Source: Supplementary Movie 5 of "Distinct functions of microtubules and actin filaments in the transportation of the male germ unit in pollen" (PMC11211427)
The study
The authors film living Arabidopsis thaliana pollen grains and tubes carrying fluorescent markers, and use drugs and mutants to test what microtubules, actin filaments and their motors do in moving the vegetative nucleus (VN) and the two sperm cells, together called the male germ unit.

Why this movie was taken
It is a drug washout test. Pollen was grown with BTB-1 (kinesin inhibitor), then given oryzalin (depolymerizes microtubules) plus BTB-1, then moved to medium with BTB-1 alone; 0 s is that transfer. One pollen grain with its tube is shown in three stacked panels: top, mCherry-MBD (magenta, microtubule marker); middle, H2B-GFP (green, labels the VN); bottom, merge. The printed clock runs from 0 to 3320 s. Scale bar 10 µm. Arrows and arrowheads were added by the authors to point out places of interest. Sperm cells are not labelled.

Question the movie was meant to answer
With kinesin inhibited, what do the microtubule signal and the VN do after oryzalin is removed?

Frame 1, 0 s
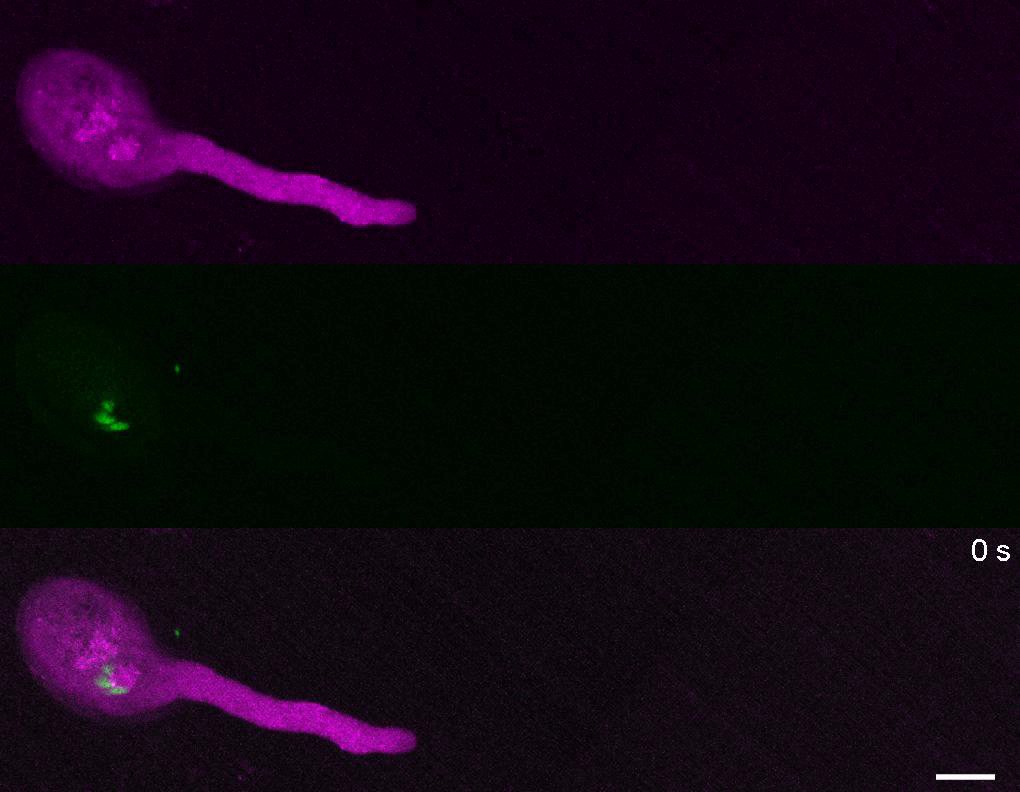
A germinated pollen grain is a large vegetative cell that extends a tube by secretion at its tip, carrying its own nucleus (VN) and two sperm cells as cargo. In Arabidopsis the VN normally enters the tube first, with the sperm cells physically attached behind it. Actin and myosins power most cytoplasmic streaming and tip growth in pollen tubes; what microtubules and kinesins contribute to moving the germ unit is less clear. This experiment separates the track from the motor: oryzalin is removed so tubulin can repolymerize, while BTB-1 still inhibits kinesin.

At transfer, the microtubule array appears largely dismantled. mCherry-MBD fills the roughly 40 µm tube almost evenly, without resolvable filaments, as expected when the reporter has few polymers to bind and spreads through the cytosol. Two brighter, ragged patches remain in the grain, one touching the VN; they may be residual microtubules or reporter gathered around the germ unit, and this frame cannot tell which. The VN, marked by H2B-GFP, is small and irregular and still sits inside the grain near the tube's base. The tube has therefore grown without its nucleus following, so elongation alone has not drawn the VN in. The unlabelled sperm cells cannot be placed.

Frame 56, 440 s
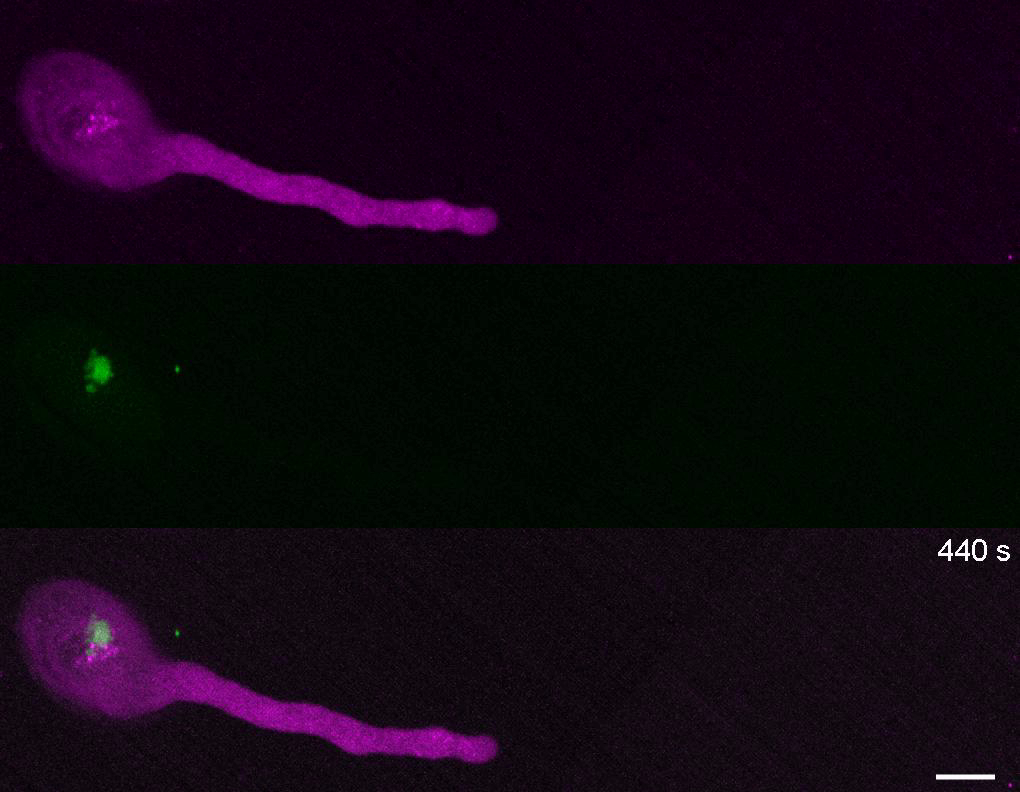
Tubulin begins to repolymerize within a minute of oryzalin removal, even with kinesin inhibited. mCherry-MBD picks out short, bright cortical strands along the tube shank by 40 s, and by about 200 s there are longitudinal strands just behind the tip. They do not build into a lasting array: by 440 s the tube is again mostly diffuse, so these early polymers are probably sparse and unstable, or partly outside the focal plane.

The VN makes a first, brief entry into the tube but no net progress. It thins toward the tube base by 280 s, and at 320 s it lies stretched over about 25 µm with its front about 15 µm inside the tube; its stepped outline suggests it was moving fast while being scanned. By 360 s it is back in the grain, at 400 s it sends a beaded thread about 7 µm into the tube, and it ends compact and deeper in the grain. No strands are resolved at the tube base at 320 s, so this entry did not visibly depend on them; residual actomyosin-driven flow is a plausible source, though actin is not labelled.

A mobile mCherry-MBD body beside the VN streaks out behind it at 320 s and is beside it again at 360 s, so the two are probably coupled. It may be the sperm cells, which carry a microtubule cage in other Arabidopsis tubes (PMC7921805). A second patch stays put in the grain. The tube meanwhile gains about 14 µm (roughly 2 µm/min).

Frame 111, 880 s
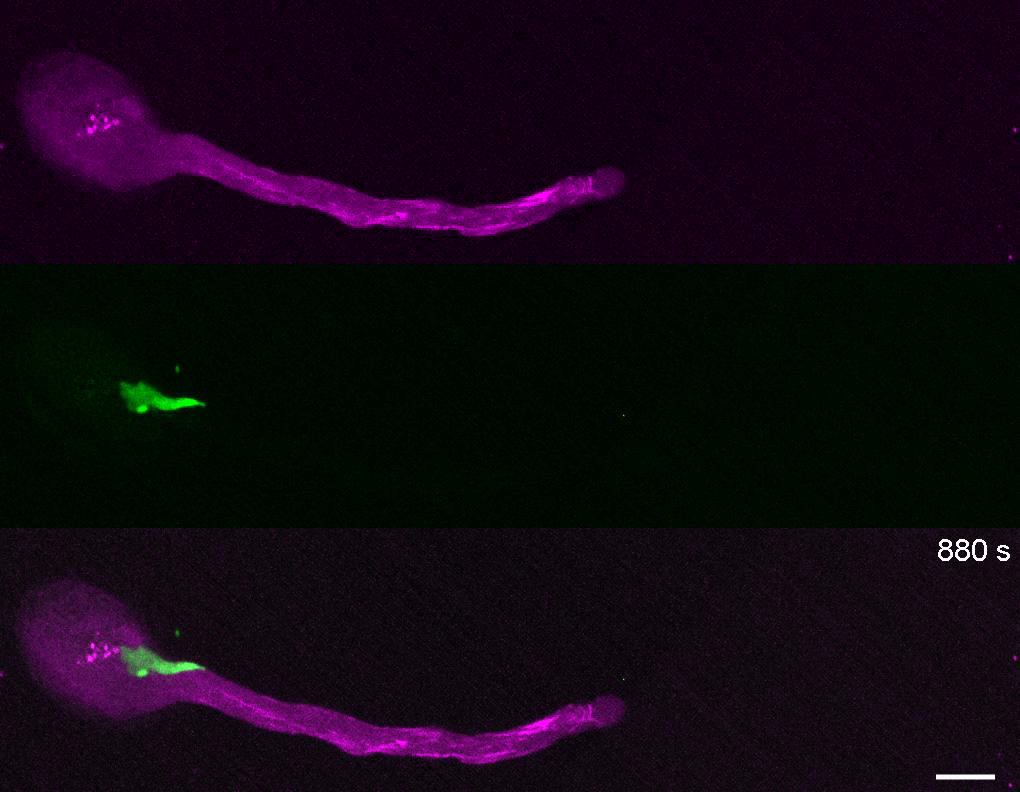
Tubulin now rebuilds a lasting array, so repolymerization does not need the BTB-1-sensitive kinesins. mCherry-MBD gathers just behind the apex by about 560 s, then marks long bundles along the shank from 640 s, with thinner strands reaching the tube base between 720 and 880 s. The apical dome stays free of filaments, and short transverse strands form below it. Growth averages nearly 4 µm/min until about 720 s, then almost stops by 880 s; whether the new array contributes is unclear.

The VN still wanders, leaving and re-entering the focal plane, nearing the tube base at 560 s and lying far from it at 720 s. By 880 s it is drawn into a taper whose tip is about 6 µm inside the tube, which suggests traction on its leading end, perhaps from actomyosin or from motors that escape BTB-1. The 320 s entry was withdrawn, so this is not yet committed. The punctate mCherry-MBD cluster stays put throughout, so it is not firmly attached to the VN.

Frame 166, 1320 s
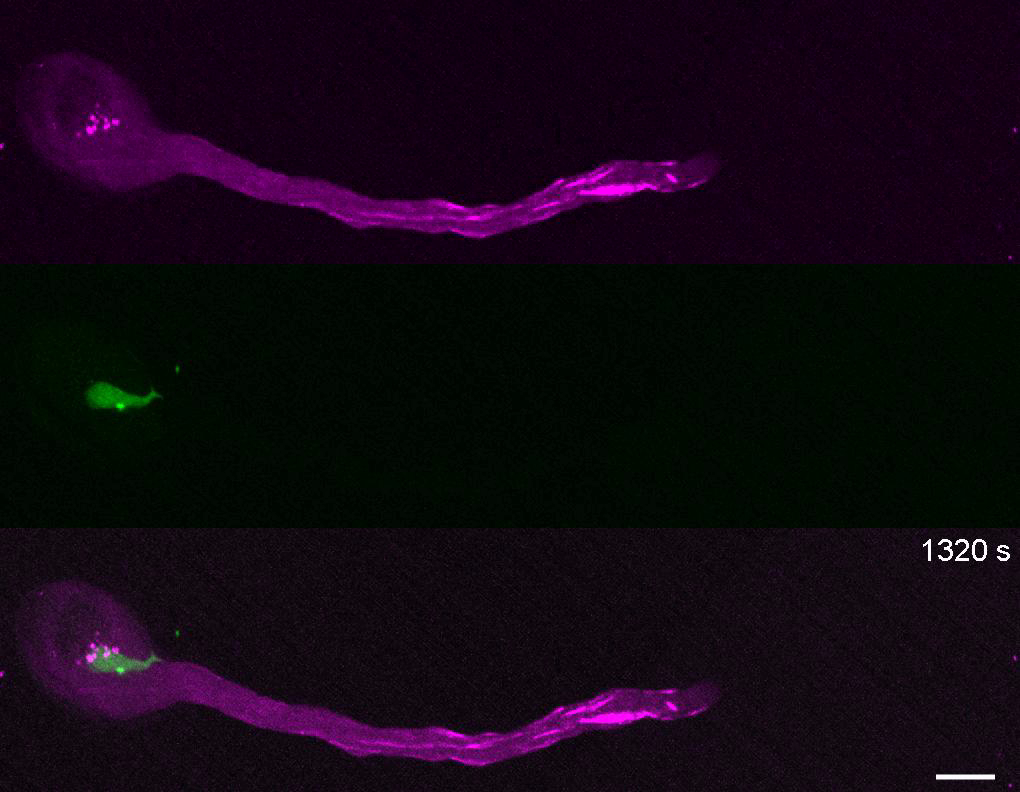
The VN does not stay in the tube even though microtubules have returned, which suggests that tracks somewhere in the tube are not enough. At 920 s it sends a hair-thin projection about 10 µm into the tube, but by 960 s this has gone and the VN is compact in the grain. It then moves to the grain's far side by 1080 s with a diffuse mCherry-MBD patch beside it, leaves focus, and returns by 1240 s with its body in the tube mouth and its front about 10 µm inside. By 1320 s it has slipped back. At 1240 s it is drawn out at both ends, as if pulled or tethered from both sides. Probably actomyosin-driven streaming carries it back and forth, while BTB-1-sensitive kinesin would normally hold or bias it tubeward; neither is visible here.

Growth stays slow until about 1000 s, then recovers to around 3 µm/min. The thickest mCherry-MBD bundles follow the advancing subapical region. At the tube base, strands run up to the mouth at 920 s, beside the thread, but are hardly resolved from about 1000 s, so sparse tracks at the entrance could also explain why the VN does not hold its place.

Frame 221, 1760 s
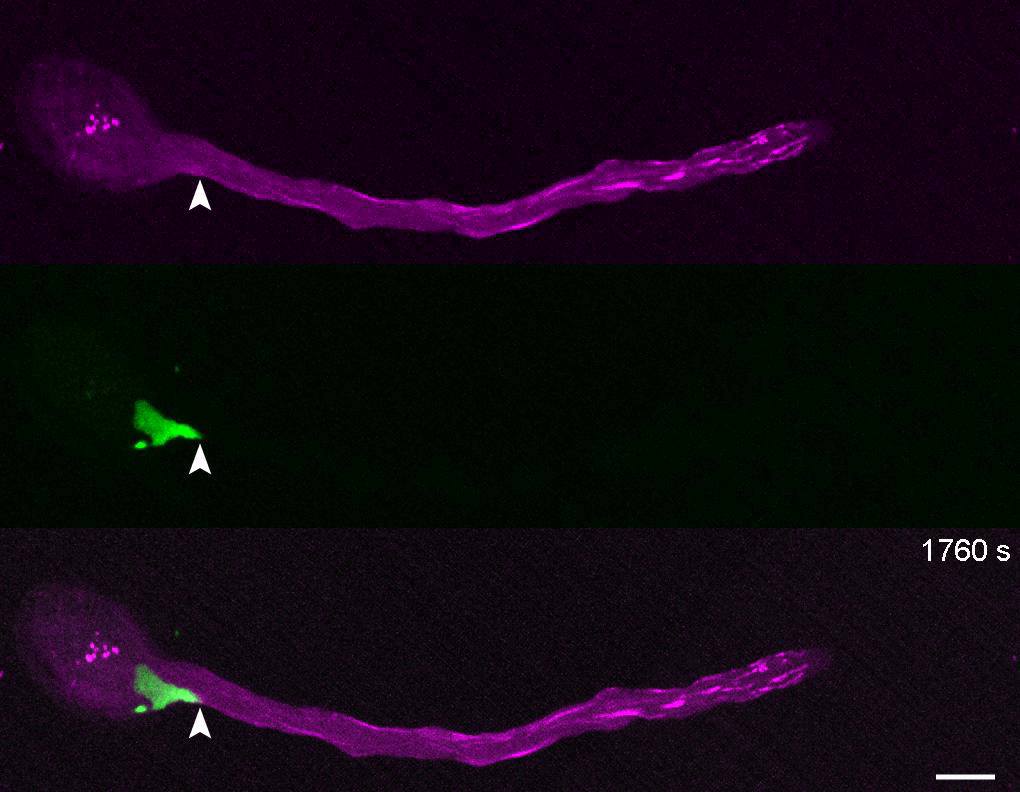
The VN now brings more than a thin thread to the tube mouth. It got here after more wandering: it lay compact at 1360 s, sent a fine thread tubeward at 1440 s, contracted by 1520 s, drifted toward the mouth at 1560 s and left focus at 1600-1680 s. At 1720 s it reappears at the mouth, tapered, with a fine thread about 5 µm into the tube. By 1760 s a thicker leading end lies there, while the broader rear spreads into the grain with a small lobe that may connect out of focus. This suggests traction at the front, though part of the route is unseen.

Microtubules at the tube base, hardly resolved since about 1000 s, begin to reappear: mCherry-MBD marks a strand along one flank at 1520 s and faint longitudinal ones by 1760 s, still sparse at the mouth itself. This timing fits microtubule-assisted entry without BTB-1-sensitive kinesin, but actomyosin could still provide the pull, and the VN has drawn back from the tube before. The tube gains about 19 µm, its fine subapical strands keeping pace with the tip.

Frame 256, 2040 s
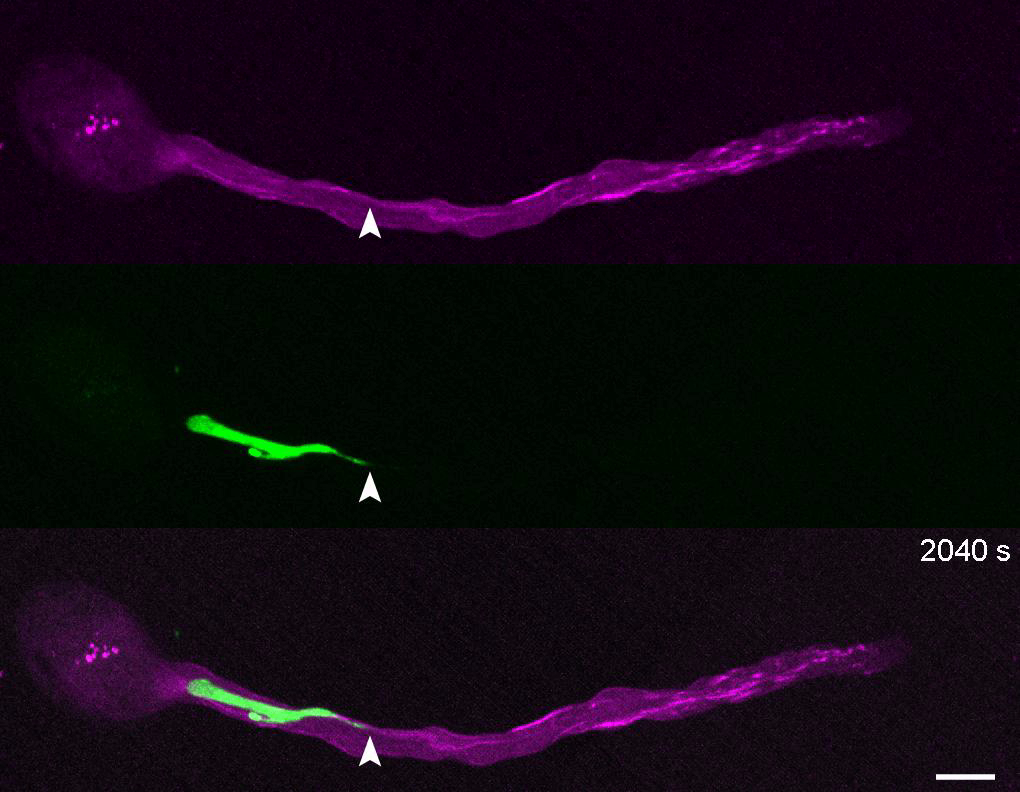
The VN now enters the tube completely, with BTB-1 still present. It briefly draws back and partly leaves focus at 1800 s, edges its leading end into the tube at 1840-1880 s, then sends a fine thread about 14 µm in by 1920 s. The body follows in a surge after 1960 s: the front advances about 18 µm in 80 s (roughly 13 µm/min) and the rear about 10 µm, drawing the VN out to some 33 µm. A front that outruns the rear suggests traction on the leading end, with the small backward-pointing lobe perhaps dragged along.

The tube grows only about 3 µm/min, so the VN is transported rather than carried by elongation, and the gap to the tip narrows. Longitudinal mCherry-MBD strands at the entrance become much clearer between 1840 and 2000 s, and the thread runs among them. This supports microtubule-assisted entry that does not need BTB-1-sensitive kinesin, weakening my 1320 s idea that such a motor was missing; actomyosin could still supply the force.

By 2040 s a diffuse mCherry-MBD patch appears at the tube mouth just behind the VN, where sperm cells would be expected. The punctate cluster stays in the grain, so it is not tightly coupled to the VN.

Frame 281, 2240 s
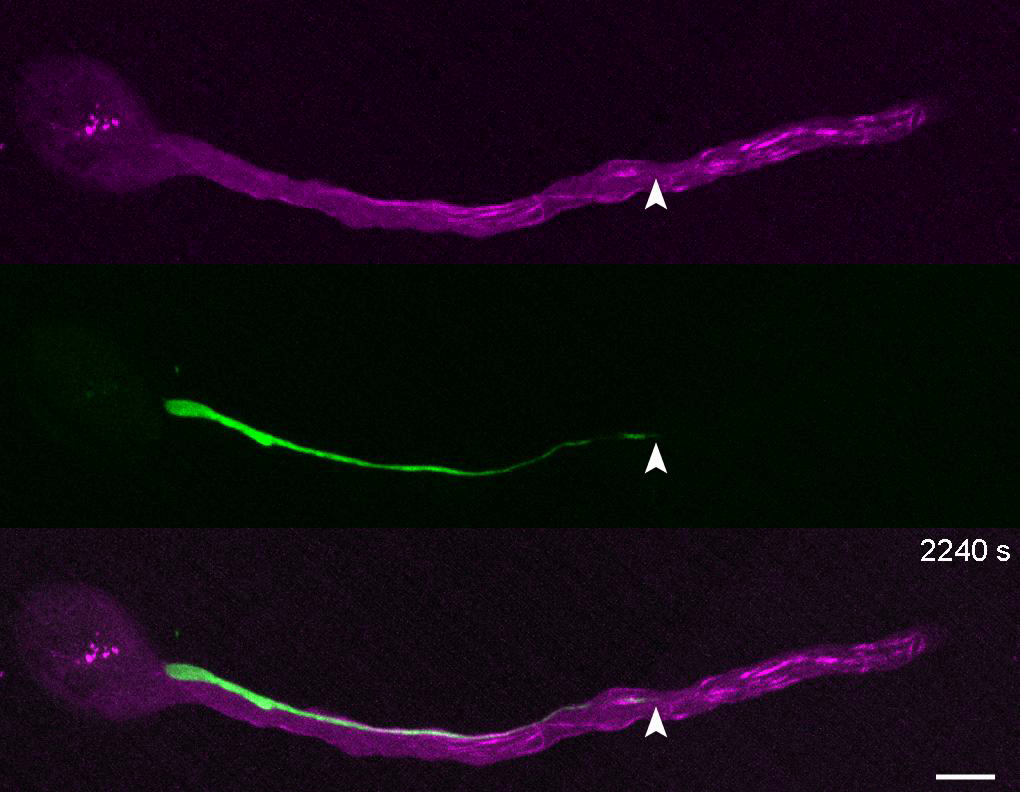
The VN is now pulled from both ends, and stretches rather than travelling as a body. Its leading thread races about 28 µm tipward by 2080 s (near 0.7 µm/s), gains another 15 µm by 2120 s, then nearly stalls. The rear advances to about 9 µm inside the tube by 2080 s, then snaps back about 11 µm and by 2120 s ends in two prongs pointing into the grain. The prongs soon merge into a blunt rear at the tube mouth, and the VN grows from about 33 to 86 µm long. My 2040 s note called entry complete, but the rear has since slipped back to the entrance.

Two separate prongs suggest rearward pulling or tethering at discrete points, possibly by return streaming. Another candidate is the bright, compact mCherry-MBD body that sits at the mouth just behind the VN at 2080 s and is gone from there as the rear recoils; it may be the sperm cells, though nothing labels them. The thread hugs one flank beside longitudinal mCherry-MBD bundles, so microtubules may guide it. In other pollen tubes, actomyosin streams tipward along the cortex, so either system, or a motor that escapes BTB-1, could supply the forward pull. Tip growth is only about 2 µm/min, too slow to explain the surge.

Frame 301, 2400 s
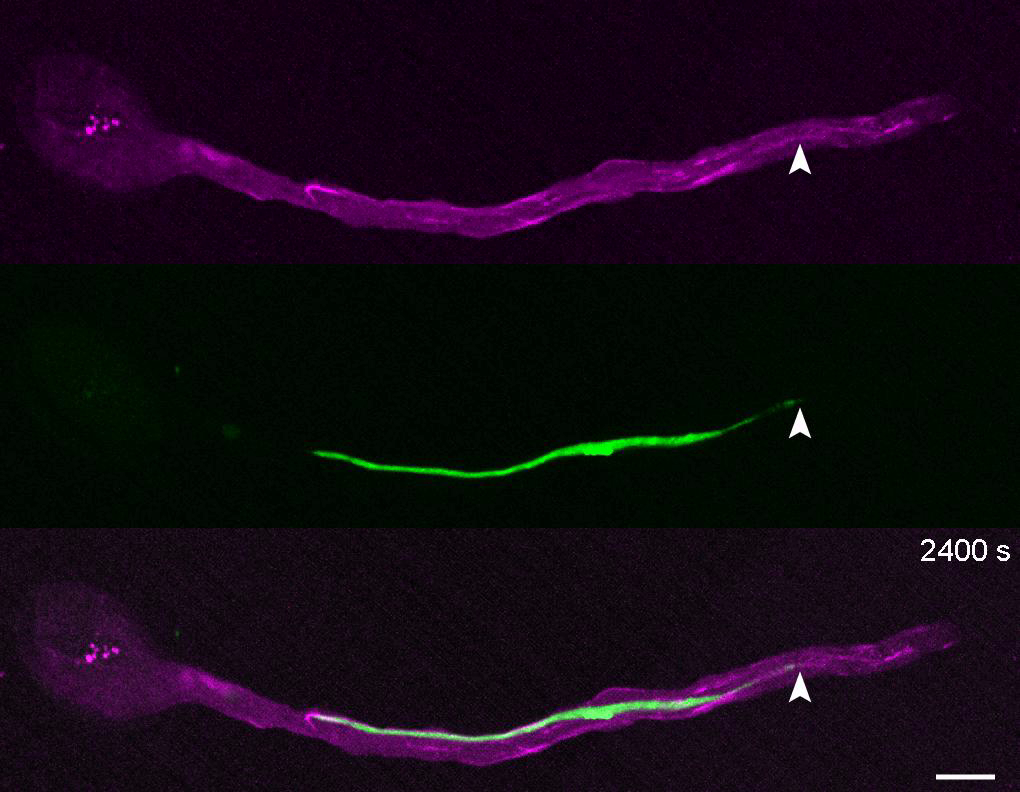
The VN first stretches further, to about 95 µm at 2280 s, and then the whole of it travels into the tube while its contents shift from rear to front. Over the interval both ends advance about 25 µm, so by 2400 s it is back near 85 µm. The main H2B-GFP swelling moves farther, nearly 60 µm (about 0.35 µm/s), leaving the rear thin. Chromatin and nucleoplasm are probably moving forward within the stretched envelope, or drag is acting on the swelling itself.

The front moves unevenly: it surges about 13 µm by 2280 s, stalls and slips back slightly by 2360 s beside dense mCherry-MBD bundles, then surges about 12 µm by 2400 s. The rear creeps to about 10 µm inside the tube, then jumps about 15 µm, suggesting that a tether or resistance gives way. As it goes, an mCherry-MBD body that followed it into the tube base at 2320-2360 s stays behind, with a faint, round H2B-GFP spot beside it at 2400 s. This may be the sperm cells parting from the VN, or a fragment pinched off the VN's rear. An mCherry-MBD strand hooks around the trailing end, which may reflect microtubules being bent or dragged with it.

The tip grows under 2 µm/min, so the VN is gaining on it. Transport tolerates BTB-1, but the force could still be actomyosin guided by microtubules.

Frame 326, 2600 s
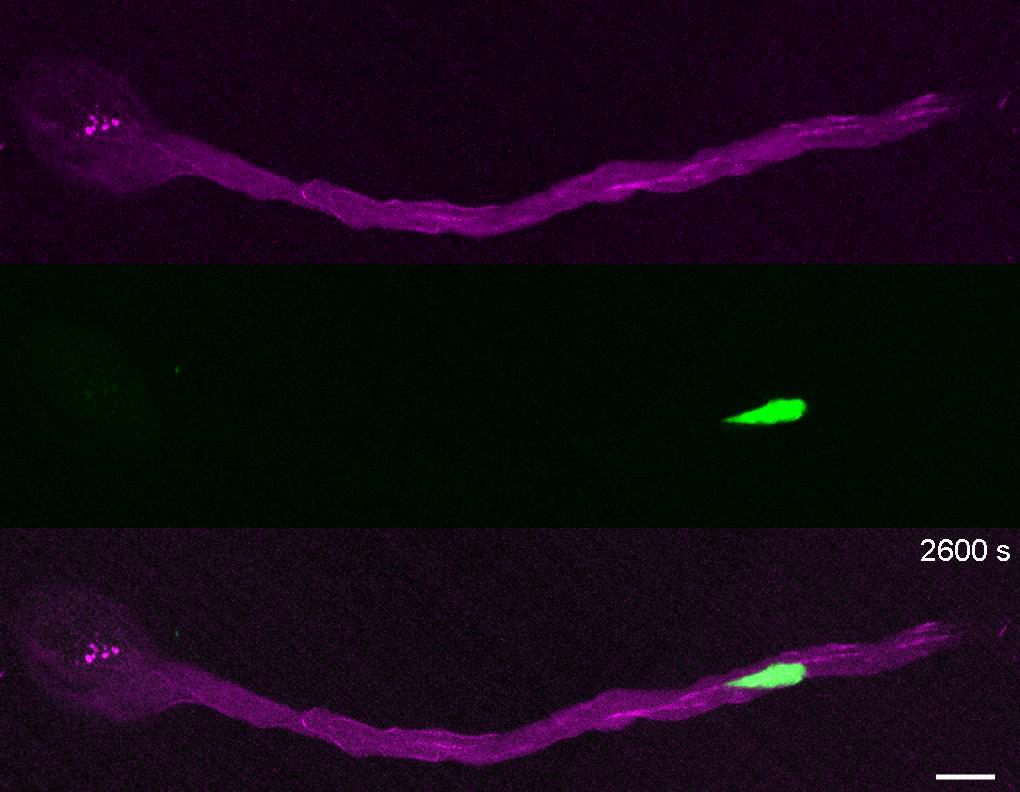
The VN stops being stretched and shortens while still moving tipward. It goes from about 85 to 15 µm long, and its rear covers about 70 µm in 200 s, fastest between 2520 and 2560 s (near 0.7 µm/s). Meanwhile its front retreats about 13 µm by 2480 s, its fine thread folding beside the body, holds, then regains that ground by 2600 s. Loss of front grip plus elastic recoil of the nuclear envelope probably explains the shortening. Yet the bulk of the H2B-GFP still shifts roughly 30 µm forward, so force also acts on the body, weakening my emphasis on leading-end traction.

The rear briefly splits into two prongs at 2560 s, suggesting separate attachments or drag. The faint H2B-GFP spot left at the tube base moves a few micrometres inward by 2440 s, falls back toward the grain by 2480 s and then disappears, as does the mCherry-MBD body near it. If these are the sperm cells, the germ unit has come apart; if not, the VN has shed a fragment. Longitudinal mCherry-MBD bundles persist beside the VN as possible guides, with actomyosin still a candidate motor. The mCherry-MBD hook stays behind, so it was probably not dragged by the VN as I suggested at 2400 s. Tip growth cannot be judged because the apex appears to leave focus.

